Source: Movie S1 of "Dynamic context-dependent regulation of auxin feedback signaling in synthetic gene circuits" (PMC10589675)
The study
The authors rebuilt a plant auxin feedback circuit in budding yeast (Saccharomyces cerevisiae). The Arabidopsis activator MP (ARF5) drives a synthetic promoter, psynAUX, which controls both a destabilized green reporter (deGFP) and the repressor sBDL (IAA12/BDL fused to a yeast repression domain). The auxin receptor TIR1 lets auxin (IAA) trigger sBDL degradation. Cells are grown in microfluidic traps (500 x 500 µm) with switchable media.

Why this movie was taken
It is the example for the "+GE" (gene expression) condition, in which galactose-driven MP and TIR1 expression is combined with auxin-triggered sBDL degradation, with auxin pulsed in 2-h cycles. The exact medium schedule is not shown in the frames. Left: DIC. Right: same cells in fluorescence, with constitutive mCherry in red and deGFP in cyan. The printed clock runs from 0 to 2790 min over 280 frames, about 10 min apart. No scale bar is visible.

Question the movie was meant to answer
How does deGFP signal behave over time, and across the cells of a population, under this changing medium?

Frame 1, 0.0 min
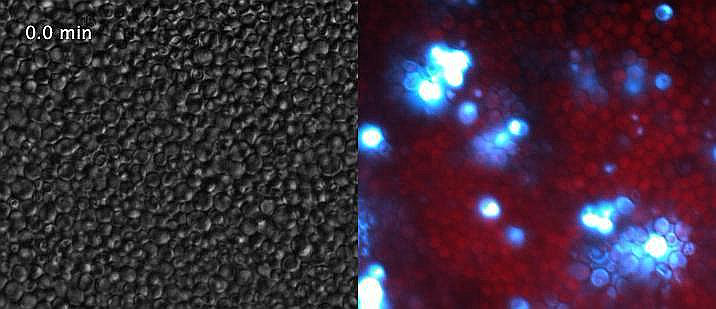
These budding yeast carry a plant hormone circuit built as a negative feedback loop. MP activates psynAUX, which drives both deGFP and the repressor sBDL; sBDL then binds MP and shuts the promoter down, including its own supply. Auxin acts as glue between TIR1 and sBDL, so the yeast's own SCF ubiquitin ligase machinery marks sBDL for the proteasome and MP is freed. Because deGFP is itself short-lived, its level should follow recent promoter activity rather than accumulated history. Here galactose must also induce MP and TIR1, so the response requires making the activator and receptor as well as removing the repressor. The experiment asks whether cells follow repeated auxin pulses, and whether they do so together.

At the start, the cells already fill the trap as a crowded layer, and most show constitutive mCherry with little deGFP, consistent with a promoter that is off or repressed. A small minority is intensely deGFP-positive, singly or in clusters. Clustering could mean that sister cells inherited an active state, though glare from the saturated cells probably lights some neighbours. Uneven galactose induction or weak sBDL could explain these outliers, as could dying, autofluorescent cells; one frame cannot distinguish them.

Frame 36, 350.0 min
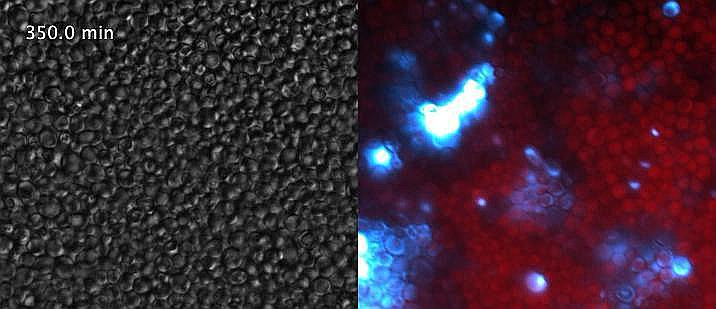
Most cells keep psynAUX nearly silent through these first six hours, still showing mCherry with little deGFP, and the minority that began active mostly loses signal. Weakly active patches in the upper right, centre and lower right all fade slowly while their cells stay in view. That fits sBDL holding MP while deGFP is degraded and diluted by growth; without the medium schedule, I can't say whether galactose or auxin has reached them.

Not all outliers follow. The brightest cluster stays saturated, and from about 2 h it enlarges into a short chain that dims toward its tip, possibly daughters budding from active cells. If this is deGFP, it needs continued synthesis or failing degradation; dead, autofluorescent cells remain an alternative. In the lower right, the bright core of one patch is lost within about 10 min, between 130 and 140 min, and its neighbours darken in the same step. Lysis or displacement fits that speed better than reporter turnover, and the neighbours' loss shows that glare had made up part of their signal. The nearby bright group fades more slowly, going by about 350 min. The new patch at the lower left has resolved cell outlines but also a bright source at the edge, so it is weak evidence of new induction.

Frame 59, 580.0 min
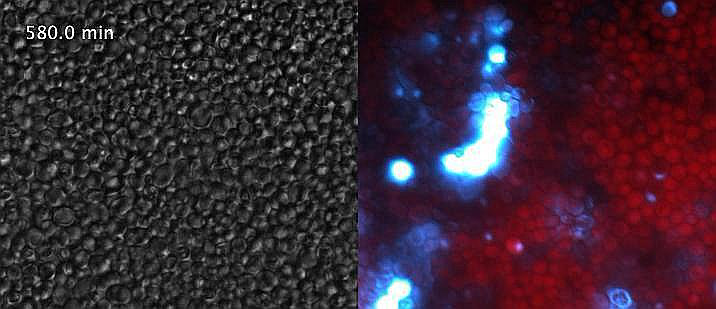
The population still gives no shared auxin response: most cells keep their mCherry and little deGFP across almost 4 h, long enough to span nearly two nominal 2-h pulses. psynAUX therefore probably remains off or repressed, perhaps with too little MP, or with TIR1 too scarce for auxin to clear sBDL.

Much of what changes is position. Cells shift together by about two cell diameters, down and to the right, probably pushed by growing neighbours. Bright cells in the lower right leave the field this way. Others move in from the top edge.

The large cluster does change: its saturated area grows by roughly 60% between 350 and 580 min as it lengthens and turns upright, and several moderately bright cells appear at its upper tip. Growth on this scale is compatible with active cells that keep dividing and pass their state to daughters, which argues against a cluster made up only of dead cells. More deGFP per cell, overlap and glare could also widen the saturated area. The isolated bright cell, by contrast, stays single, with no obvious bright daughters, so arrest or death remains possible there.

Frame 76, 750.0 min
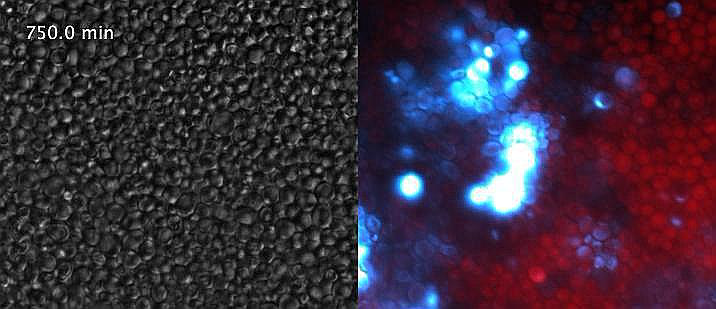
Cells above the large cluster become deGFP-positive together, while most of the population stays silent. From about 620 min, faint cells there brighten into a patch of intact-looking cells at graded, mostly moderate levels. The rise is still under way after about 2 h, a plausible pace for MP to drive psynAUX once sBDL falls. Weaker gains also appear in other dim cells nearby, and they persist when cells are followed with the drift, so this is more than arrival. Yet most cells on the right keep mCherry with little deGFP, so a shared auxin pulse alone can't explain it. Probably the responding neighbours share ancestry or a favourable MP/TIR1 balance. Bright cells also drift in from the top and crowd the patch, so arrival and glare add to the increase.

The graded signals make dead-cell autofluorescence less likely for the patch, though it remains possible for the isolated, unchanging saturated cell. The large cluster drifts down and stops enlarging near 640 min; its upper end then loses saturation, with separate cells becoming visible, through deGFP loss or thinning of overlapping cells. To the right, one cell brightens with its signal concentrated at one side, which suggests damage or a cell lying partly out of focus.

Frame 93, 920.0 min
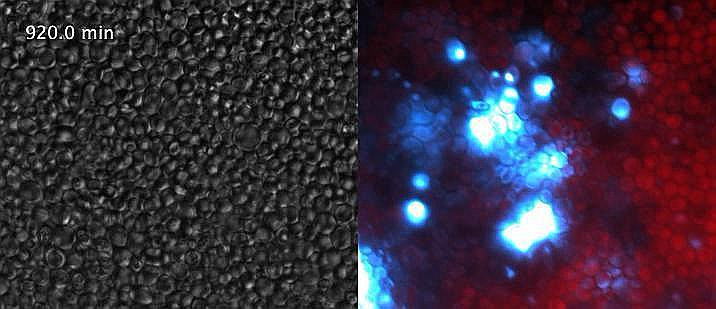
Neighbouring groups now change deGFP in opposite directions, so their promoters are not simply following the shared medium. The patch above the large cluster gains saturated cells until about 840 min, while the cluster's upper neck loses saturation between 800 and 830 min. The last saturated part of the neck goes within a single 10-min step, leaving many moderately bright, well-outlined cells spread between the two groups. That is too abrupt for reporter turnover alone, even with a destabilized deGFP: lysis or displacement of a few very bright overlying cells fits better, and their glare went with them. Slower dimming at the neck's upper end could still reflect falling psynAUX output, perhaps because resynthesized sBDL has captured MP again.

By 920 min the upper patch also begins to resolve into separate cells. The cluster's lower core and the isolated cell stay saturated, as expected if either reporter turnover fails there or deGFP is made continuously. The one-sided cell on the right becomes evenly bright by about 810 min, so a shift in focus or position, perhaps with real induction, now seems likelier than damage. Across the right side, mCherry-positive cells remain largely deGFP-silent for longer than one nominal 2-h cycle.

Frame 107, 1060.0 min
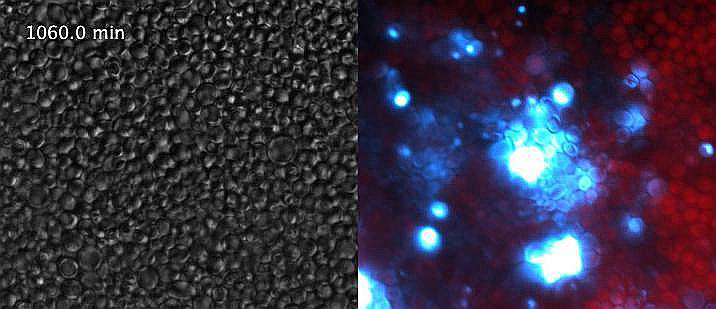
Individual cells scattered through the trap now become deGFP-positive, while the population still shows no shared response. From about 970 min, faint, small sources at the upper left brighten almost in place. So do two isolated sources among the mCherry-rich, largely deGFP-silent cells on the right. Because they strengthen over 1 to 1.5 h with little movement and sit far from the saturated clusters, local psynAUX induction seems likelier than arrival or glare, though dying cells or cells rising into focus remain possible. Similar timing could reflect a medium change reaching them all, with only a few holding enough MP and TIR1 to respond.

Other cells lose signal. One bright cell near the top vanishes between 940 and 970 min, so abruptly that lysis or displacement fits better than reporter turnover. A right-hand cell instead fades gradually, consistent with falling promoter output. The central patch gathers into a compact saturated core ringed by moderately bright cells; the lower cluster and isolated cell stay saturated.

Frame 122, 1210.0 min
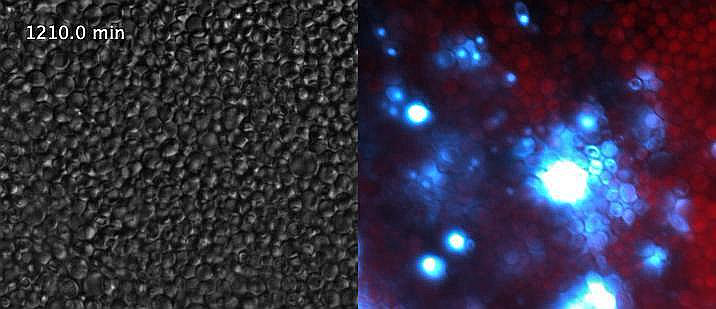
Moderately active cells now keep or slowly lower their deGFP rather than following a shared pulse, across more than one nominal 2-h cycle. To the right of the central core, the cells spread into separate, well-outlined neighbours at graded levels. Such intermediate output fits sBDL feedback partly restraining MP, with each cell settling according to its own MP and TIR1 supply; dilution or reduced glare could contribute. The bright cell above them fades gradually, consistent with falling promoter output.

The core stays saturated but turns from elongated to rounded between 1160 and 1180 min, too fast for new expression and better explained by cells being repacked. General drift continues, carrying the lower cluster partly out of view. On the left, the dimmer of two isolated sources brightens toward saturation.

Several upper-left sources now look like points smaller than neighbouring cells, and one separates into two, so shrunken dying cells or small buds weaken my earlier induction reading. Most mCherry-positive cells on the right remain deGFP-silent.

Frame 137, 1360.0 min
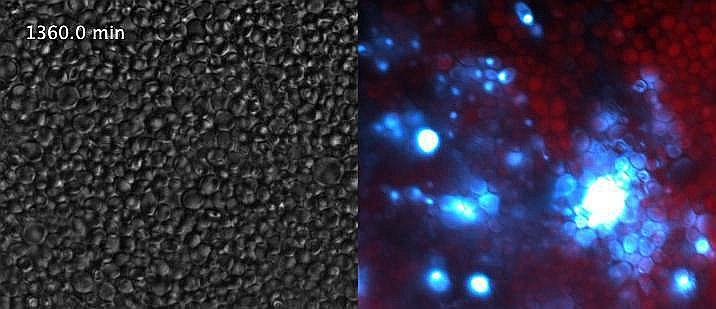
A second group of cells, to the left of the saturated core, now switches psynAUX on, while most mCherry-positive cells stay deGFP-silent. A few faint cells there brighten stepwise from about 1240 min and approach saturation by 1340 to 1360 min. They are not alone: from about 1300 min, small sources at the upper left and a row at the left edge also begin to gain signal, so the slow decline of the past hours turns into a wider rise. Outlines remain visible and neighbours differ in level, so induction in living cells fits better than dying-cell autofluorescence. The pace is compatible with MP driving the promoter as auxin clears sBDL, but silent cells nearby show that auxin alone is not enough. The brightest spot lies where cells seem to overlap, so stacking may exaggerate the gain.

Two cells at the lower right also gain signal, perhaps partly by coming into focus. The core stays saturated; at its lower-left margin, small bright cells appear, possibly daughters or cells exposed by repacking. Of the two isolated lower-left sources, one keeps its saturation while the other, saturated for most of the past 22 h, dims modestly. General drift carries the lower cluster out of view, so its loss is not shutdown.

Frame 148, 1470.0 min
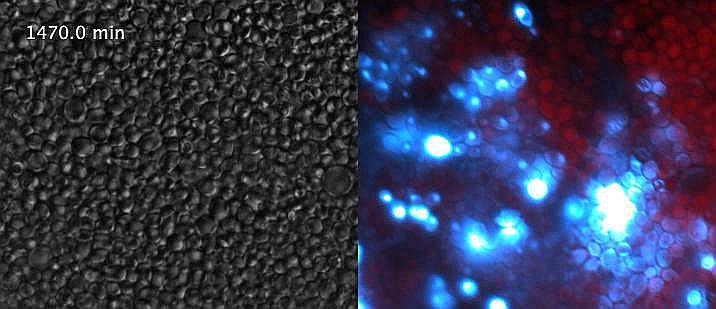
Several separate groups on the left half of the trap raise psynAUX output in the same 1.5 h, the nearest thing so far to a coordinated response. A faint cell between the left group and the core climbs to saturation by about 1420 min. The left group's right-hand cell brightens over the same period, and the row to its left follows by 1450 to 1470 min. Distant groups rising together suggest a shared trigger, perhaps a medium change that lets TIR1 clear sBDL in cells with enough MP. Yet mCherry-rich cells on the right stay deGFP-silent, so the response probably depends on lineage or local galactose induction.

The upper patch fills with outlined, moderately bright cells around its former points, which weakens my dying-cell reading there, although glare contributes. The newly saturated round cell could still be dying.

Some cells at the core's lower-left margin peak near 1400 min, then dim as they move, consistent with reporter turnover or less overlap. The left group's two lobes separate, probably through repacking.

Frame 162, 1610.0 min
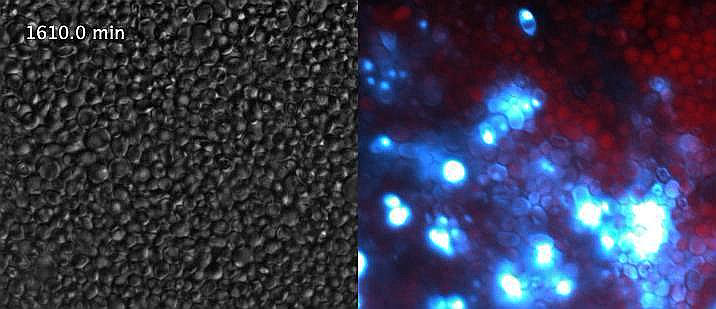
The rise shared by the active groups crests near 1510 to 1530 min, and psynAUX output then falls across much of the trap. The upper-left patch shows the fall best: most of its moderately bright cells fade between about 1490 and 1560 min, leaving small sources almost in place, so displacement alone is a poor explanation. By 1610 min falling cells clearly outnumber rising ones even when followed with the drift. A rise and fall in separated groups looks like one slow pulse: sBDL recaptures MP as it is made again, and deGFP is degraded. Withdrawal of auxin could start this, but the feedback itself could too. Saturation hides any similar dip in the brightest cells.

Not every cell takes part. Beside the lower group, a small cell brightens from barely visible at 1490 min to near saturation by 1540 min, perhaps partly by rising into focus. The left row splits into two clusters, and one bright cell is carried against the core, so the core's apparent enlargement is largely crowding. Between groups, outlined cells at low levels become clearer, probably weakly active, though glare contributes. mCherry-rich cells on the right remain deGFP-silent.

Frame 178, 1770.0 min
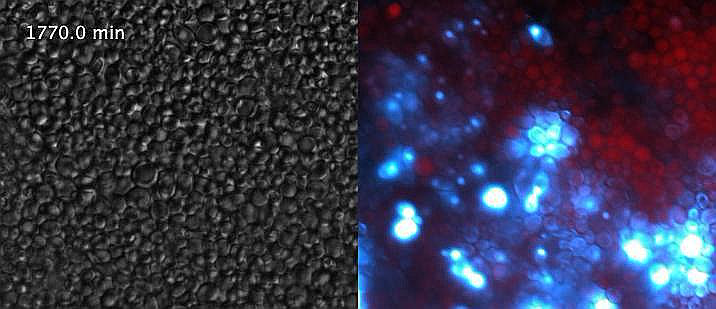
The shared decline in psynAUX output runs on to about 1720 min and then reverses, so the active groups begin to gain deGFP again together. The left row shows both halves: it blurs and dims to about 1730 min, then brightens by 1770 min. Because drift-corrected signal turns up in several separated regions at about the same time, this is more likely a real trough than a focus change of one row, although focus may add to it.

Cells in the large lower-right core separate into individual bright cells with moderately active, outlined neighbours between them. Repacking explains part of this, but some cells may also have lost deGFP during the decline as newly made sBDL recaptured MP; saturation hides which dominates. The group above and to its left keeps intermediate output throughout. Its bright lower tip is drawn into a chain and detaches by about 1740 min, so that new cluster reflects movement rather than induction.

Single neighbours still differ under the same medium: by about 1690 min a strongly mCherry-positive, deGFP-silent cell lies beside the active left row. Small sources near the isolated saturated cell also brighten from about 1690 min, as weakly induced buds or dying cells. That isolated cell stays saturated, so it cannot report the dip, and right-hand mCherry-rich cells remain silent.

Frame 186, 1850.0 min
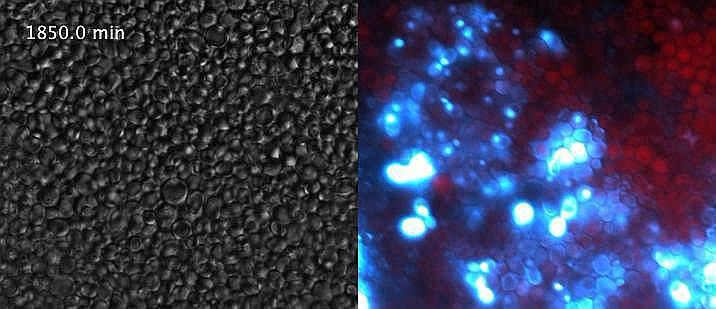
Active groups on the left and in the centre raise psynAUX output together, in a second and clearer shared rise after the one that crested near 1520 min. It has been building since about 1740 min: the upper-left sources brighten and multiply, the left row climbs to saturation, and the upper central group develops a saturated core by 1840 min. By 1850 min nearly 70% of moderately bright places gain signal and fewer than 10% lose it, even when followed with the drift, so arrival is not the cause. A common cue fits these distant rises; it may be auxin letting TIR1 clear sBDL in cells with enough MP, although the frames do not show the medium. Merging cells and glare exaggerate the gain.

Competence still differs between neighbours: the mCherry-positive cell touching the left row stays deGFP-silent, as do right-hand cells, while the bright cell near the top dims. Below the central group, one bright cell has a darker interior, probably a vacuole excluding deGFP, which favours an intact cell. The isolated source stays saturated, so it reports no pulse. The lower-right group drifts partly out of view, so its loss is not shutdown.

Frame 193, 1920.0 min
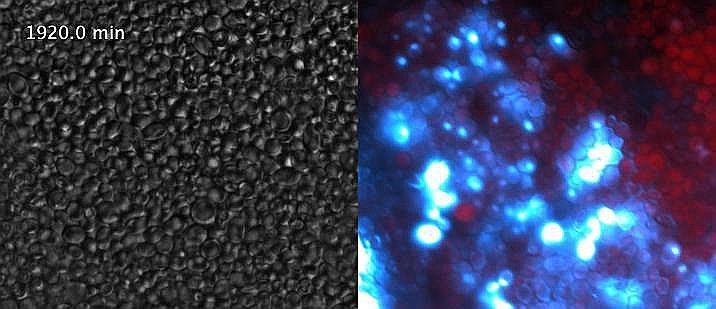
The second shared rise reaches its crest near 1900 to 1910 min, the highest mean deGFP so far, about 6.5 h after the previous crest. Some less active cells join it late. Above and left of the central group, several faint, outlined cells at the border of the mCherry-rich zone reach intermediate deGFP between about 1870 and 1920 min. No saturated source lies among them, so glare explains little; psynAUX induction in cells with enough MP is likely, though rising into focus could contribute. Below the central group, a small bright cell also climbs to saturation by about 1900 min.

The left row swings from horizontal to vertical between 1880 and 1900 min, too abruptly for expression; growing neighbours probably repacked it toward the isolated saturated source. The mCherry-positive cell moves with these neighbours yet stays deGFP-silent, so even close contact and shared medium don't impose a response. Most right-hand cells also stay silent. The lower-right group's apparent decline is largely drift out of view.

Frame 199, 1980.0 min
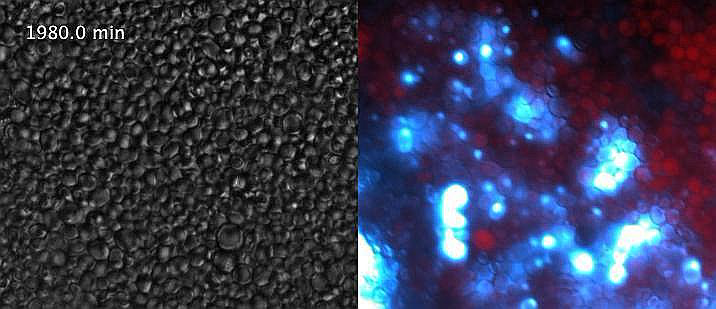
The shared rise has turned over: after its crest near 1910 min, more cells now lose deGFP than gain it. The loss is plain among the weakly active cells between the left row and the central group, where small sources dim and mCherry shows through more clearly. That fits sBDL recapturing MP as deGFP is degraded; weaker glare or loss of focus could contribute. The cells at the border of the mCherry-rich zone lag behind and keep raising psynAUX output. Their group gains a bright centre by 1970 to 1980 min, with outlined cells at graded levels around it, though crowding may add to it. So the shared pulse sets the trend, while single groups differ in when they turn.

Right of the left row, one cell changes from fairly even signal to a bright spot inside a dimmer body by about 1950 min. This could be an overlying small cell, or reporter concentrating in a damaged or dying cell.

The row packs against the isolated saturated source, so its longer column is not new expression. Its mCherry-positive neighbour remains deGFP-silent.

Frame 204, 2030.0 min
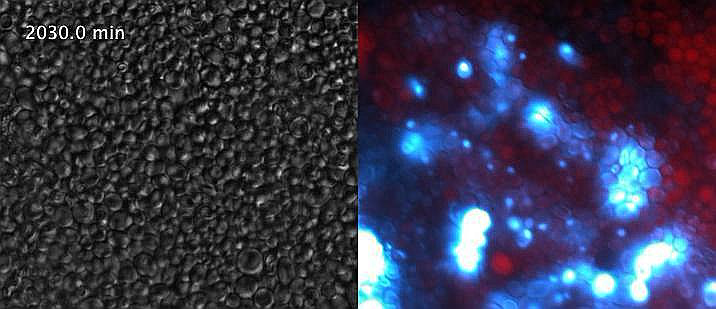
The shared decline in psynAUX output steepens, and the central group now joins it: its saturated lower core breaks up between about 1990 and 2020 min, while cells at its upper end stay bright or gain signal. Falling output in the brightest cells, as new sBDL recaptures MP and deGFP is degraded, could explain the core's loss. Because the cells spread and their outlines sharpen as this happens, thinning of overlapped cells or a focus shift probably contributes. Several now have darker interiors, probably vacuoles, which favours intact cells.

About two thirds of moderately bright places lose signal by 2030 min, but exceptions remain. The border group keeps a bright centre, and among the upper-left sources one fades by about 2010 min while its neighbour brightens to near saturation by 2020 min.

Right of the left row, the bright spot shifts to the edge of its dimmer, outlined companion and weakens, so an adjoining small cell or bud now seems likelier than reporter concentrating in a damaged cell. The mCherry-positive cell beside the row remains deGFP-silent, as do most right-hand cells.

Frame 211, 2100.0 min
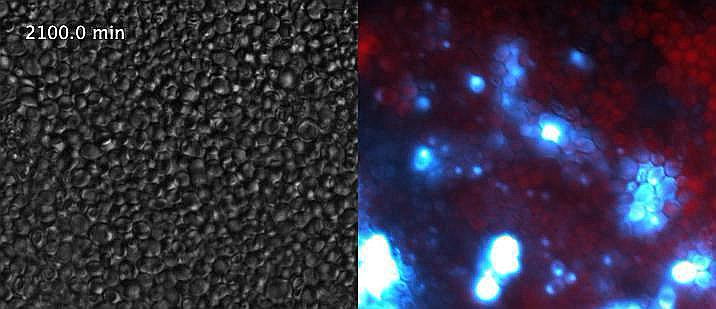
Active groups go on losing deGFP together; the field's fall is at its steepest near 2050 min. Weakly active cells between the left row and the border group dim gradually over the 70 min, and mCherry shows through more evenly. Most of the loss remains when cells are followed with the drift, so it fits degradation of deGFP after sBDL recaptures MP, with less glare from departing bright groups adding to it.

The border group's centre is the clearest exception: it reaches saturation by about 2050 to 2060 min and holds it, while its outlined neighbours stay intermediate. The central group settles into outlined cells at graded levels and does not regain its saturated core, which strengthens falling output over a passing focus shift. Near the top, the source that neared saturation at 2020 min slowly dims, consistent with a brief single-cell pulse.

The left column pinches into two bodies by 2080 min, probably through repacking. The mCherry-positive cell beside it stays deGFP-silent until drift carries it out of view, so its disappearance is not a response.

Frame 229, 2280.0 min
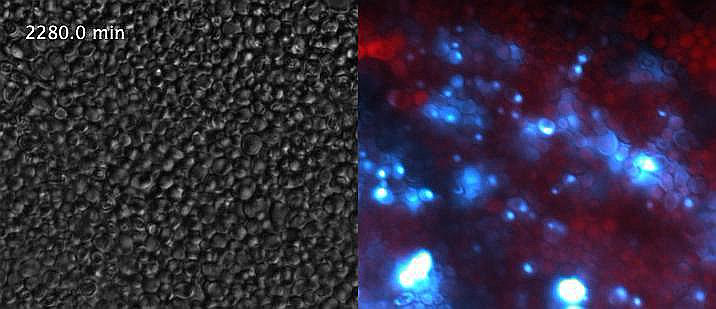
The shared decline bottoms out near 2200 min, and scattered groups then raise psynAUX output in a third coordinated rise, while most mCherry-rich cells stay deGFP-silent. From about 2190 min several sources appear and brighten near the left edge, and by 2220 to 2280 min an upper-left source is surrounded by outlined cells at moderate levels. Their graded signal with no saturated neighbour favours induction in living cells, probably as sBDL is cleared where MP is sufficient. Gains in followed cells match those of the whole field, so drift from the left edge and focus only add to the count. Strongly mCherry-positive cells beside this patch remain silent.

Before this rise, a bright cell near the top fades within about an hour and the source left of the border group loses its bright core, consistent with deGFP turnover during the decline or a focus change. The large lower-left cluster loses saturation, mostly after 2190 min, although drift carries it further into view. Real reporter loss or thinning of overlapping cells is therefore likely. The central group, in contrast, drifts out of view, so its disappearance is not shutdown.

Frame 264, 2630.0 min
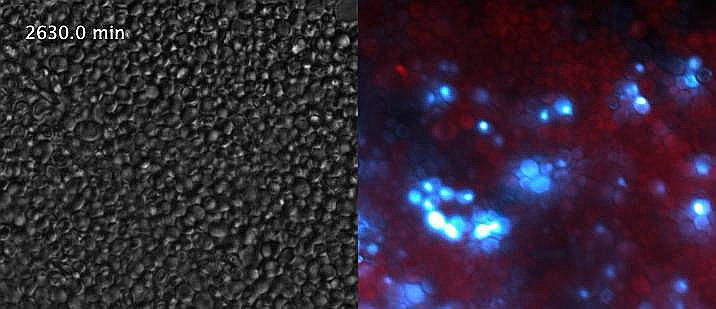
The third shared rise crests near 2400 min and then falls across most of the trap: from about 2420 to 2600 min, places losing deGFP outnumber those gaining it by roughly five to one. The fall is about as large in cells followed with the drift as in the whole field, so sBDL recapturing MP while deGFP is degraded fits better than displacement. Groups still turn at different times. The upper-left patch keeps climbing to a few very bright cells near 2480 to 2510 min, then falls by 2630 min to intermediate, well-outlined cells that are still present. Small sources across the middle also dim or disappear, helped by less glare and continued drift.

The left-edge group brightens to saturation by 2400 min and opens into an arc of separate cells, several still saturated at 2630 min. These cells may have high MP or weak sBDL feedback, or saturation may hide their decline.

The crests near 1520, 1910 and 2400 min lie about 6.5 and 8 h apart, so they do not track each 2-h auxin pulse. Slower supply of MP and TIR1, delayed sBDL feedback, or a slower medium change are all possible. The lower isolated saturated cell and much of the border group drift out of view, while many mCherry-positive cells remain deGFP-silent.

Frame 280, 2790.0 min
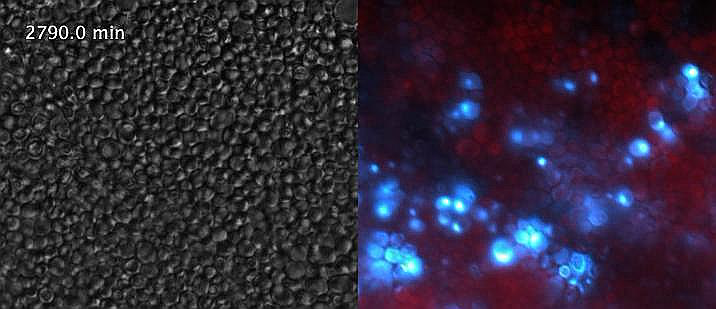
The shared decline ends near 2650 min, and a smaller fourth rise lifts deGFP in several groups until about 2760 min, while some cells still go the other way. Outlined cells below the arc brighten from about 2660 min into rings with darker interiors, probably vacuoles excluding deGFP. That favours intact cells whose MP has been freed from sBDL, though drift and focus contribute. Left-edge groups gain too, partly by drifting in. Meanwhile, the intermediate cells right of the arc lose deGFP and blur by 2790 min, through falling psynAUX output or loss of focus.

One end of the arc's saturated chain dims sharply between 2750 and 2760 min, and one large bright body remains by 2790 min. Lysis or one cell sliding over another fits this speed better than reporter turnover.

The crests at about 1520, 1910, 2400 and 2760 min are 6 to 8 h apart, repeated but uneven. Many mCherry-positive cells remain deGFP-silent to the end: here the responding minority rises and falls in slow, partly shared waves of graded activity, without a visible 2-h pulse. Unequal MP, TIR1 and sBDL levels probably decide which cells join.

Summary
This yeast circuit is a negative feedback loop: MP drives psynAUX, which makes both deGFP and sBDL, and sBDL then represses MP. Auxin lets TIR1 send sBDL for degradation, while galactose must supply MP and TIR1.

At 0 min most cells in the crowded trap showed mCherry with little deGFP, beside a few very bright outliers. Weakly active patches faded over the first 6 h, although the largest cluster grew. A local rise began near 620 min and a weaker one near 960 min.

From about 1300 min separated groups rose and fell together, cresting near 1520, 1910, 2400 and, weakly, 2760 min, with troughs near 1720, 2200 and 2650 min. Most of each change remains when cells are followed with the drift, so movement is not the main cause. The falls fit sBDL recapturing MP while deGFP is degraded and diluted; the frames do not report either protein. A few very bright bodies vanished within one 10-min step (140, 830 and 2760 min), more like lysis or displacement than turnover.

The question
The movie answers this partly. Across cells, deGFP ranges from undetectable to saturated, active cells tend to cluster, and neighbours sharing medium differ. A strongly mCherry-positive, deGFP-silent cell beside the saturated column at 2030 min shows this well.

Over time, the active minority follows slow, partly shared waves 6 to 8 h apart. Single groups can lag or oppose them, and many cells stay silent to 2790 min. No 2-h rhythm stands out: in the averaged, unsaturated signal even a 1% ripple at that period would have been clear, though pulses out of step between cells could cancel. A related yeast circuit with a destabilized GFP was reported to stay synchronized as chemical cycles were shortened from 10 to 2 h, with smaller amplitude (PMC8242030), so such a reporter is not necessarily too slow.

What drives the waves is open. The medium schedule is not shown, and slow field-wide rises and falls also occur, at other times, in the companion movies without the GE part and with the GE effect alone in a modified MP circuit. The waves therefore can't be assigned to auxin or galactose here. Saturation hides dips in the brightest cells, and glare blurs neighbours.

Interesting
1. Active cells occur in patches, suggesting that responsiveness, or plasmid or integration copy number, is inherited. Unequal galactose induction is another possibility, since nutrient history can make GAL induction highly variable between cells (PMC5293160). Confidence is moderate for patchiness, low for inheritance, because glare and crowding mimic it. Tracking lineages at low density with unsaturated exposure, and measuring copy number in sorted cells, would test this.

2. Some cells stay saturated or nearly so for many hours despite a destabilized reporter: one isolated cell from the start to about 1330 min, before dimming, and another from about 1190 to beyond 2000 min. They may be dying, have failing proteasomes, or make deGFP continuously. I'm confident of the persistence, not its cause. A viability dye, an empty-channel control and a translation block would separate these.

3. The active groups move through waves together although neighbours differ in level. A shared medium change, a common metabolic state or delayed sBDL feedback entrained by the medium could do this. Confidence is high for the waves from 1300 min on, low for their cause. Recording the medium with a tracer dye, holding auxin and galactose constant, and removing sBDL feedback would separate these.

4. Strong mCherry often marks deGFP-silent cells, most clearly on the right at 1060 and 1610 min. Circuit expression could burden active cells, or silent cells could differ in physiology or circuit content. Confidence is low, since glare can mask mCherry and focus varies. Background-corrected single-cell measurements, including an MP-free strain and direct MP and TIR1 tags, would test it.

